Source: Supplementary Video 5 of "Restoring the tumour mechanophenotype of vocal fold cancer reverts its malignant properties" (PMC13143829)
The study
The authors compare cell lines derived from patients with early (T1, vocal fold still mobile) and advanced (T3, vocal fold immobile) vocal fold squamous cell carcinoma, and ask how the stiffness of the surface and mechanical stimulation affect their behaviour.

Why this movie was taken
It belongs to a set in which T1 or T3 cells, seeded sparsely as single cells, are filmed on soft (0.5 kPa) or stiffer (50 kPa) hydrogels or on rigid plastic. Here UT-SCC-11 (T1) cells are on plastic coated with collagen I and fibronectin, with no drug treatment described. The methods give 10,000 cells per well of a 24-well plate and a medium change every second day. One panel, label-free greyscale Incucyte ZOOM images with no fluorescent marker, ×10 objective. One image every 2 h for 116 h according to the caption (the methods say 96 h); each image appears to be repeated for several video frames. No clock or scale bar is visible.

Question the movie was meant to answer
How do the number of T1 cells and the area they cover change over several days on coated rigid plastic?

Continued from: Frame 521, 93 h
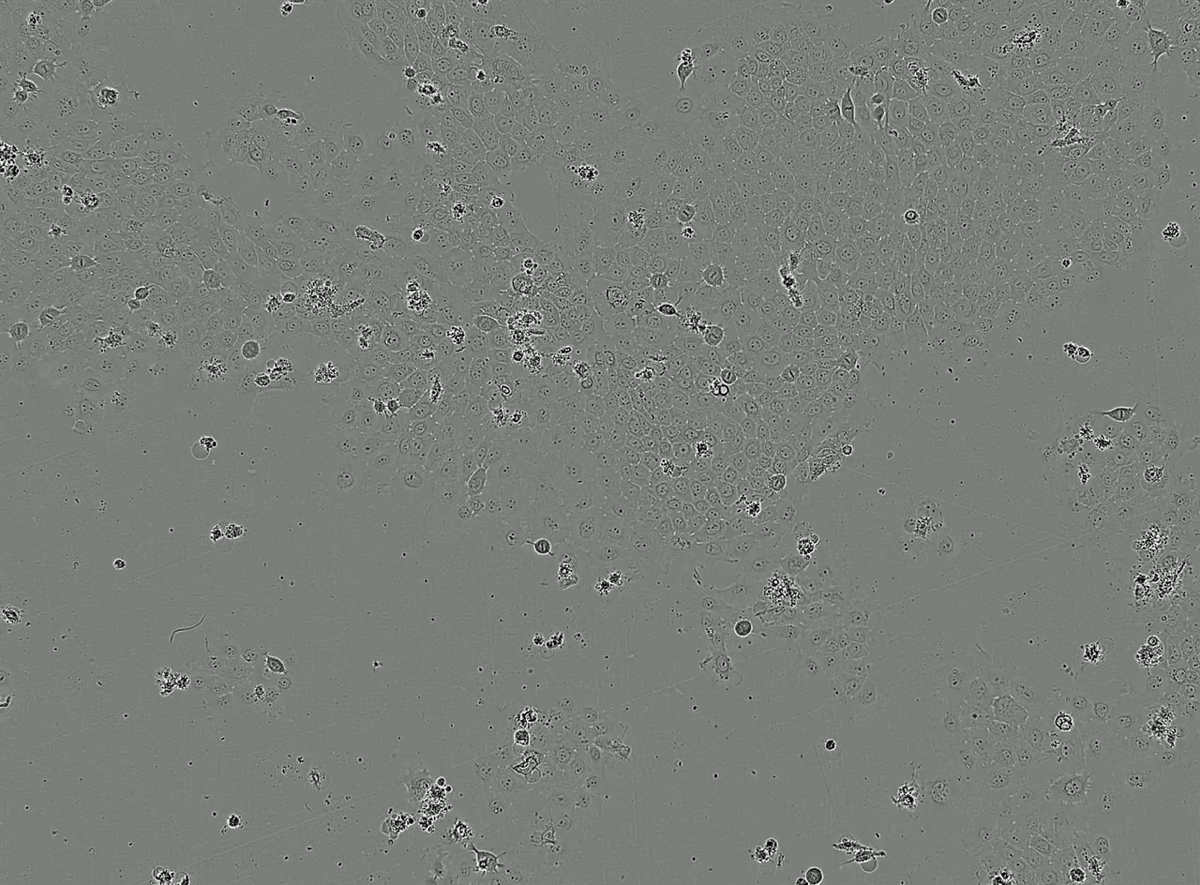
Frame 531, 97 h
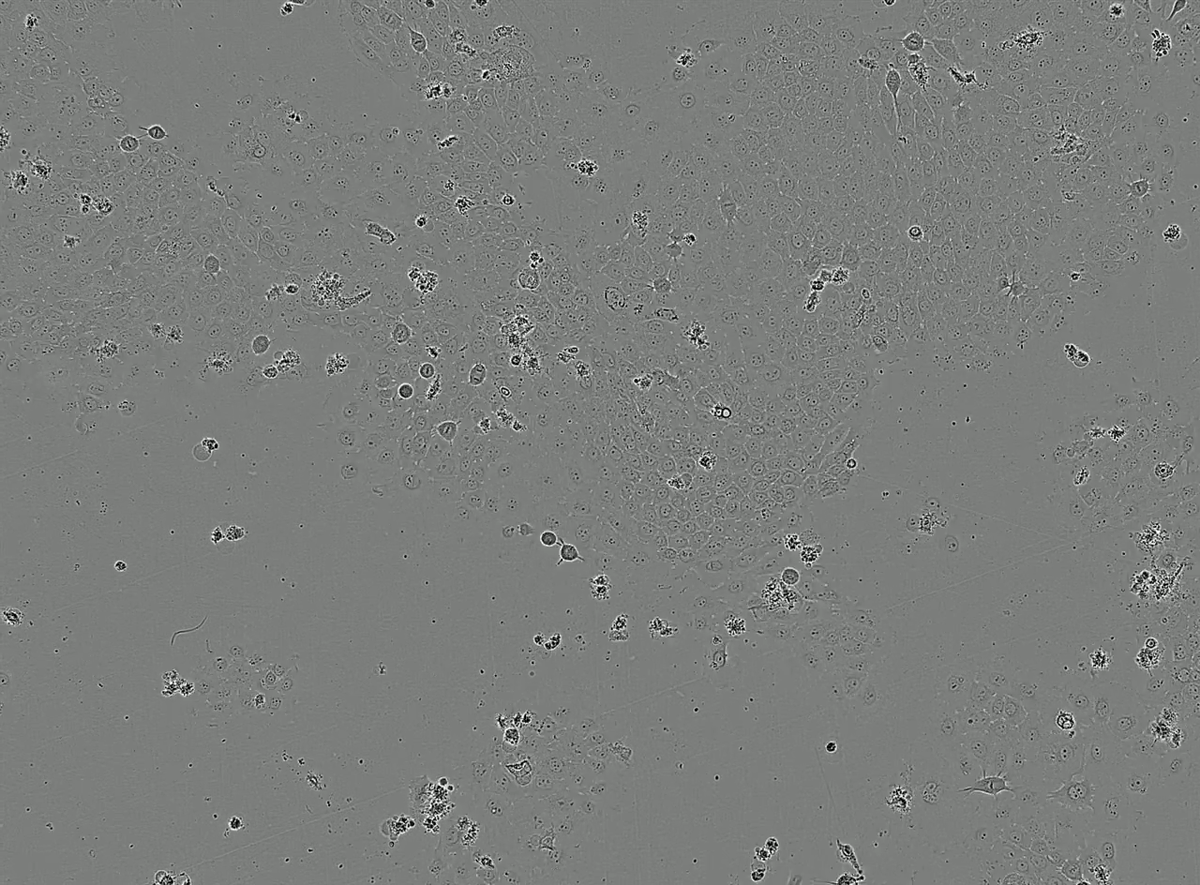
Mitosis in these T1 cells again ends in opposite ways. The barred sphere below the lower central island, round since 86 h, gives way to a blebbed mass by 97 h, fitting death after prolonged mitotic arrest. On that island's lower rim, the sphere seen at 93 h is still round. The tailed cell now touching it carries its own dark bar, so it is more likely a neighbour entering mitosis than a sister.

Another wave of rounding follows along the left of that island, where several spheres and a tailed, barred cell appear among flat neighbours, so many cells still enter division late in the culture. One of the spiky cells between the joined islands flattens without leaving remains nearby.

Elongated, flat cells now line the granular right edge of the lower central island, so living cells hold that rim. New tailed cells appear in the upper right and lower right islands, and covered area barely changes.

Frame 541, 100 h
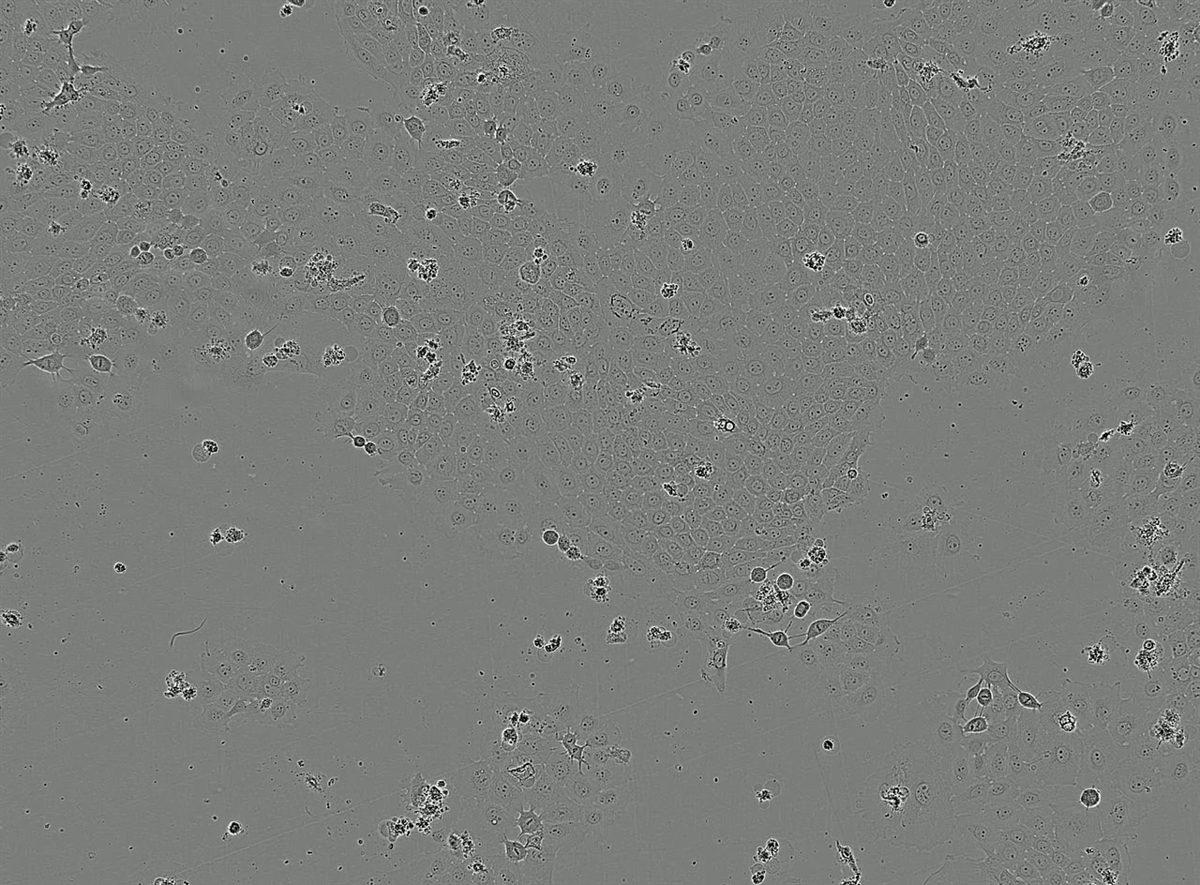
Rounding in the T1 cells again moves from place to place, with recovery more common than death. Along the left of the lower central island, the tailed, barred cell and one sphere have given way to flat cells by 100 h, consistent with division and re-spreading. The barred oval cell among them is replaced by a blebbed mass, another sphere probably is too, and so is a spiky cell between the joined islands; apoptosis during faulty mitosis is plausible for the barred one. Tapered cells in the upper right island and tailed cells near the lower right have flattened.

New rounding clusters locally: spheres, a barred cell and long-tailed spindles at the lower central island's bottom, several pulled-in cells in the lower right island, and spiky cells in the left and bottom islands. This probably mixes mitosis with actomyosin contraction.

On the lower rim, the first sphere is still round, now for at least 4 h of recording, while its barred neighbour has become small, lumpy bodies that could be daughters or blebs. A sphere in the left-hand sheet, present since 89 h, is now teardrop-shaped and has not re-spread. Covered area rises by about five points as island edges advance.

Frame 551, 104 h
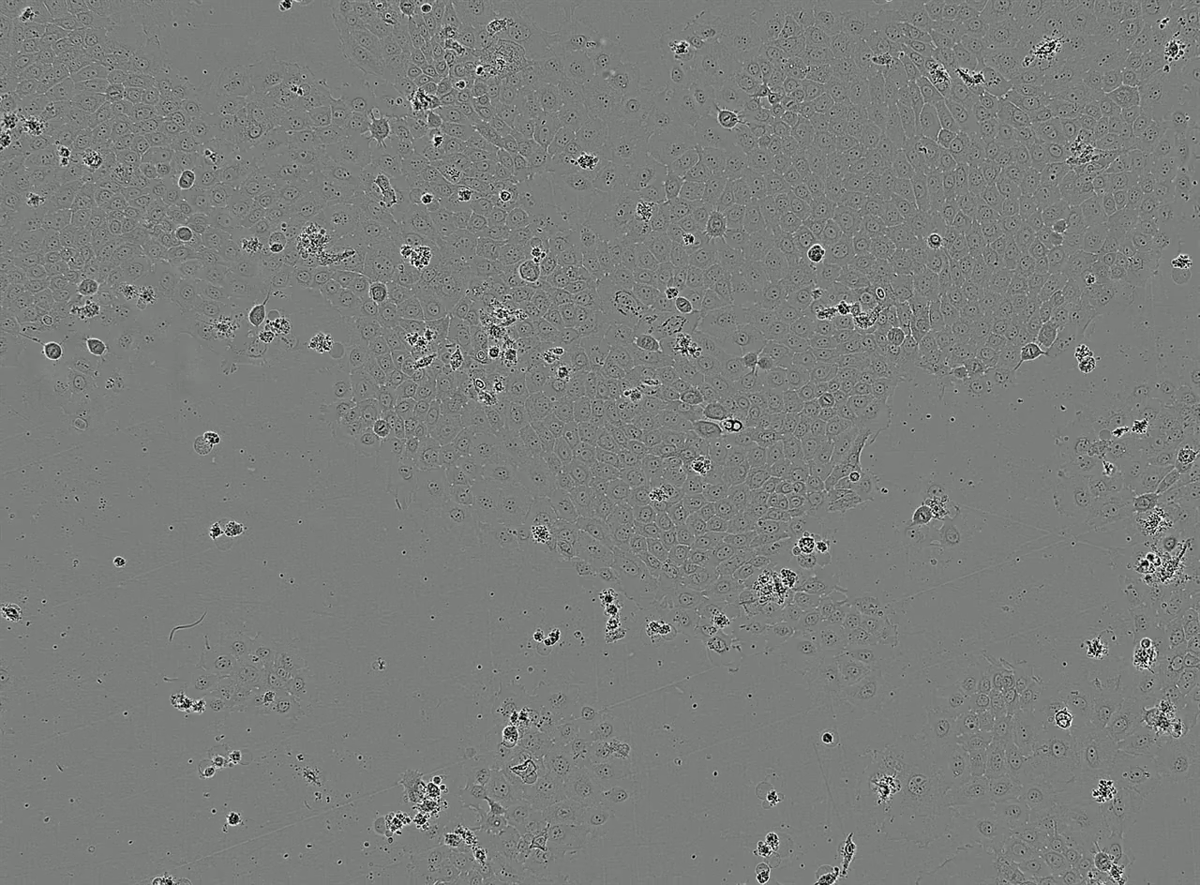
The rounding seen at 100 h mostly resolves in the T1 cells by 104 h, consistent with completed mitosis and relaxed actomyosin tension. At the bottom of the lower central island, the spheres and long-tailed spindles give way mainly to flat cells, although blebbed masses remain among them. The pulled-in cells of the lower right island are replaced by small, tightly packed flat cells, as expected of daughters or re-spread neighbours.

Two pointed cells at the left-hand sheet's lower edge are replaced by smooth spheres. These are probably the same cells, either rounding up for division or losing adhesion before death. Higher in that sheet, an oval cell with two parallel dark bars resembles anaphase, the best sign yet of chromosome separation, though chromosomes are unlabelled.

Loss persists: the sphere on the lower central island's lower left edge, barred at 93 h and round ever since, becomes a blebbed mass, so it probably died after a prolonged mitosis. Flat cells fill the place of its neighbour's lumpy bodies. New rounded or tailed cells appear across the upper right and lower central islands, and covered area barely changes.

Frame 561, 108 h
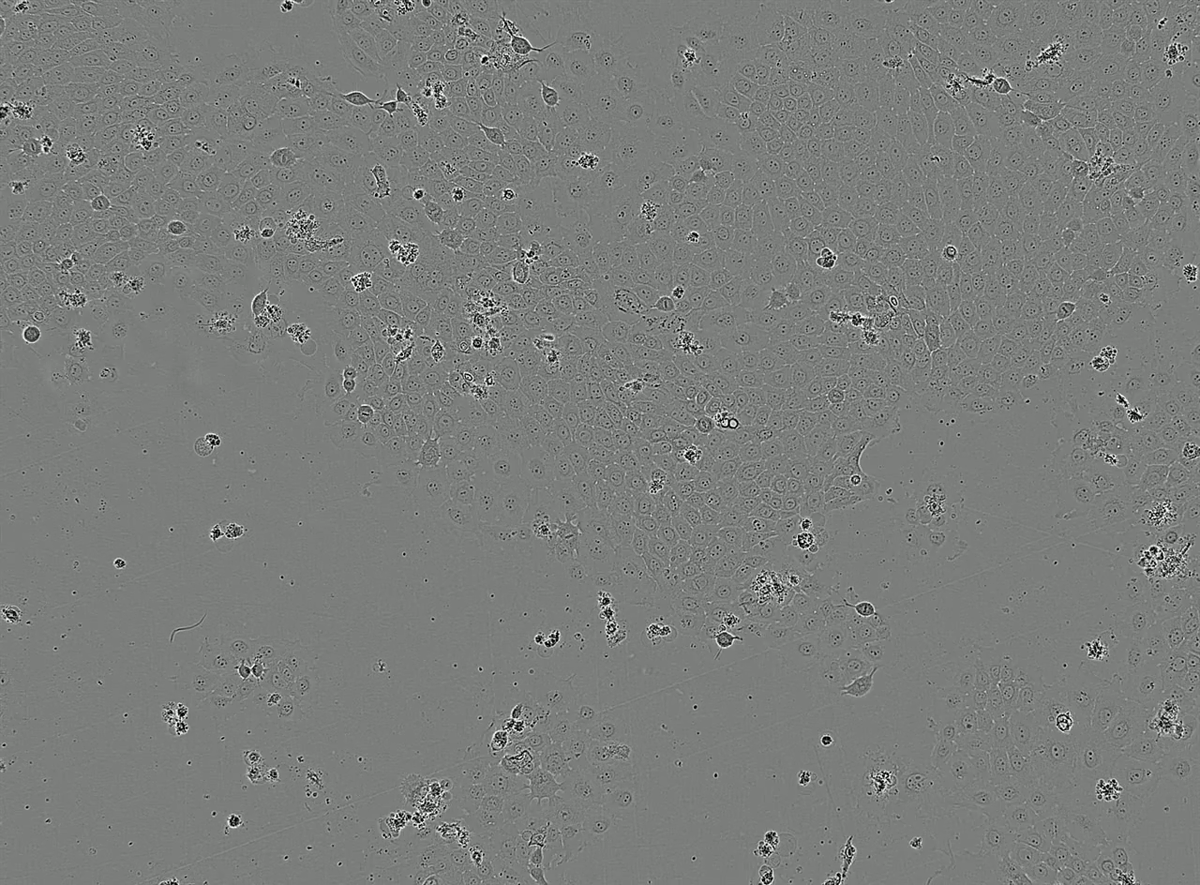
Rounding in the T1 cells again ends in both division and death. The barred sphere in the upper part of the joined islands and the spiky round cell near the left-hand sheet's junction with the top island have given way to flat cells by 108 h, without new remains, consistent with completed mitosis and re-spreading. The oval cell with paired bars is also gone, supporting anaphase, though daughters cannot be assigned.

At the left-hand sheet's edge, a blebbed mass now lies where one of the two spheres sat, so that cell was dying rather than dividing; the other remains round. Another mass replaces a round cell at the lower central island's upper left, probably by apoptosis. On that island's lower left edge, a barred round cell remains, perhaps still in metaphase, with a new tight pair above it that could be daughters or dying cells.

New spindles cluster around the upper junction, and star-shaped cells appear at several island edges, probably mixing actomyosin contraction with mitotic entry. Covered area barely changes.

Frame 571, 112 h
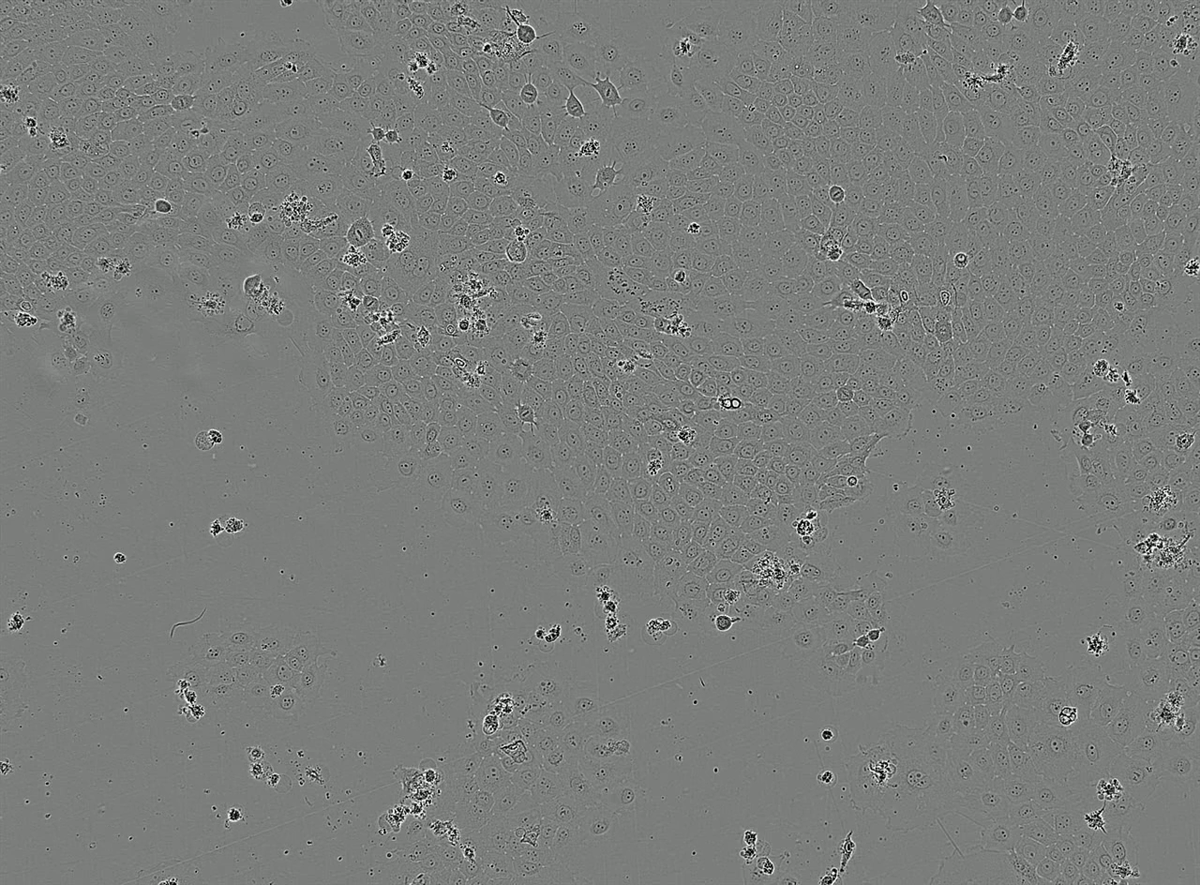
Most of the T1 cells that rounded for mitosis at 108 h seem to have completed it. On the lower central island's lower left edge, the barred cell and the tight pair above it give way to flat cells by 112 h with no new remains, so the pair was more likely daughters than dying cells. Two facing compact cells in the lower-left clump also flatten, as do the star-shaped cells in the bottom island and at the lower central island's lower edge, consistent with division or relaxed actomyosin tension.

The remaining sphere at the left-hand sheet's edge is replaced by a blebbed mass, so neither rounded cell there now appears to have divided. Small tailed bodies near the lower right could be contracted or dying cells.

New rounding continues: a large oval cell and a spiky cell in the joined sheet carry metaphase-like bars, and more spiky cells appear around the upper junction. Covered area edges up to about 71% of the field, so division and spreading still slightly outweigh loss.

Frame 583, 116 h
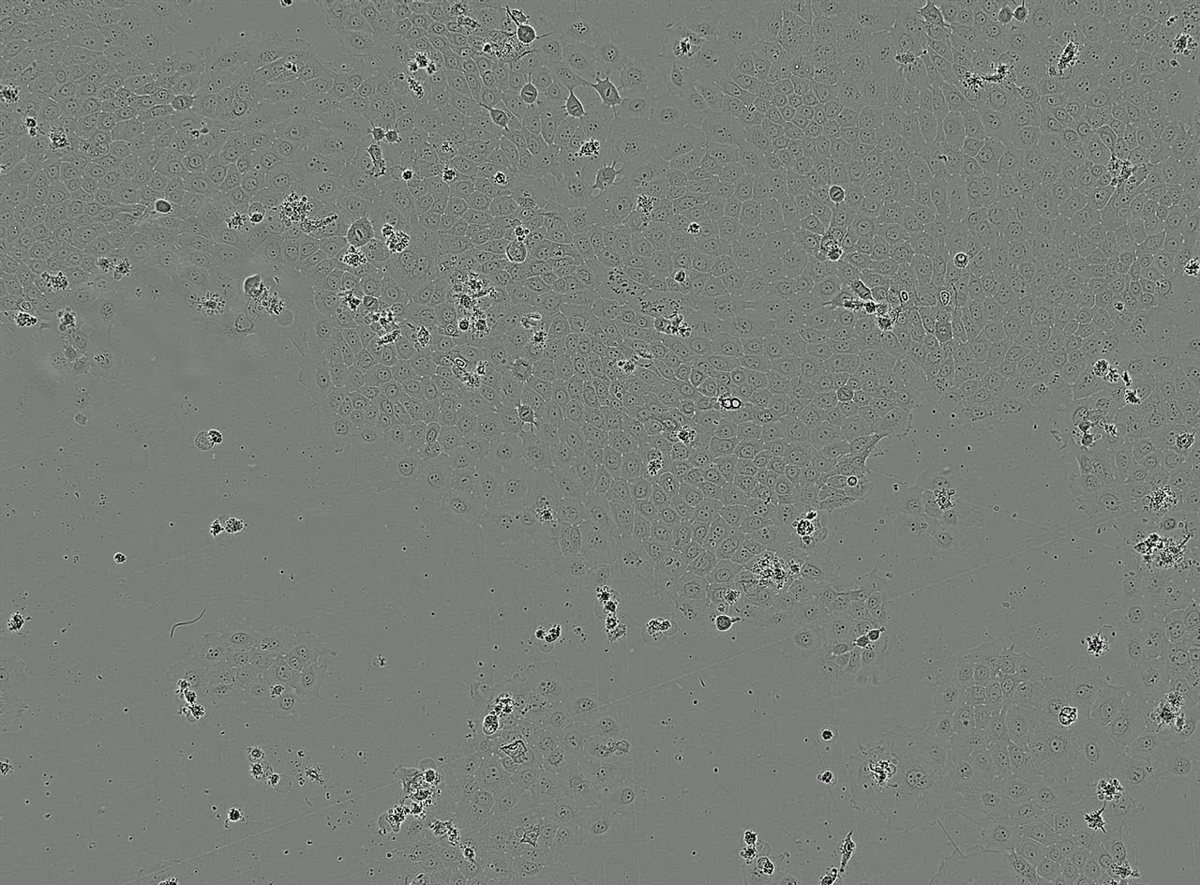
The T1 cells show no visible change between 112 and 116 h: spiky and barred cells, flat neighbours and even loose remains keep the same shape and place. Living cells that were rounding every few hours would hardly all stop at once, so this is the last image repeated, not a pause in division or movement. The metaphase-like cells in the joined sheet therefore have unknown fates.

The end state still helps answer the movie's question. Separate islands of at most a few dozen cells at 0 h have become a largely continuous sheet of several hundred across the upper field, with islands and bare matrix below. Cover has risen from about 31 to 71% of the field over some 60 h of recording, as small increases added up. Division, spreading and island fusion probably all contributed, despite steady death, but without tracking their shares stay unknown.

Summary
These T1 carcinoma cells behave as a cohesive epithelium. Integrins presumably grip collagen and fibronectin on the rigid plastic, rim cells spread over free matrix, and cell-cell junctions probably hold the islands together when they meet. At 0 h, about 54 h into a recording that opens on scattered single cells, separate islands left most matrix bare. By 52 h the islands were larger and several had met. By about 67 h the left-hand sheet, the lower central island and the upper right islands formed one connected sheet, which reached the far-right island near the end, while islands and bare matrix remained below.

Many cells rounded, some with metaphase-like bars. Some places then held flat cells, consistent with division or relaxed contraction; others held blebbed masses, probably apoptotic. Each interval added little, but gain clearly outran loss. The image labelled 116 h repeats the previous one. Real images are about 2 h apart, so the labelled 116 h spans only about 60 h.

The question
Both cell number and covered area rise. Cells cover about 22% of the field when the recording opens, 31% at 0 h, 49% at 52 h and 71% at the end, so cover more than doubles in about 60 h of recording. These values depend somewhat on where faint lamellae are judged to end, but the rise does not. Nuclei at least double by a rough count over the same time. Because the later sheet is packed with nucleated cells, division must have contributed as well as spreading, unless many cells migrated in. One field cannot test stiffness or stage. For comparison, in the companion movies T1 cells on 0.5 kPa gel stay rounded and sparse, and T3 cells on the same plastic fill nearly the whole field, again one field each.

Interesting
1. Some cells may die in mitosis. A barred sphere below the lower central island stayed round from 86 to 93 h and was a blebbed mass by 97 h; another on that island's lower rim was barred at 93 h, still round at 100 h and blebbed by 104 h. Each stayed round for at least 4 h of recording, against about 1 h for HeLa mitosis (PMC3180452). Spindle faults or a prolonged checkpoint arrest could explain it. Confidence is moderate; film H2B-labelled chromosomes with a caspase reporter, and compare soft gels.

2. Groups of cells contract and recover within one or two images, about 2–4 h, for example at 26–30 h and in the far-right island at 82–86 h. Bursts of actomyosin tension, perhaps triggered by dying neighbours, could do this. Confidence is low to moderate because mitotic rounding looks similar, and some pointed cells carried metaphase-like bars; image myosin and calcium, inhibit ROCK, and check against medium changes.

3. Blebbed remains accumulate on sheets that stay largely closed beneath, suggesting that neighbours extrude dying cells without losing the barrier, as kidney epithelial sheets do with lamellipodia and an actomyosin ring (PMC7810754). Confidence is moderate for closure but low for extrusion, since remains also drift. Test with confocal imaging of junctions and actin plus a death marker, tracking each event.

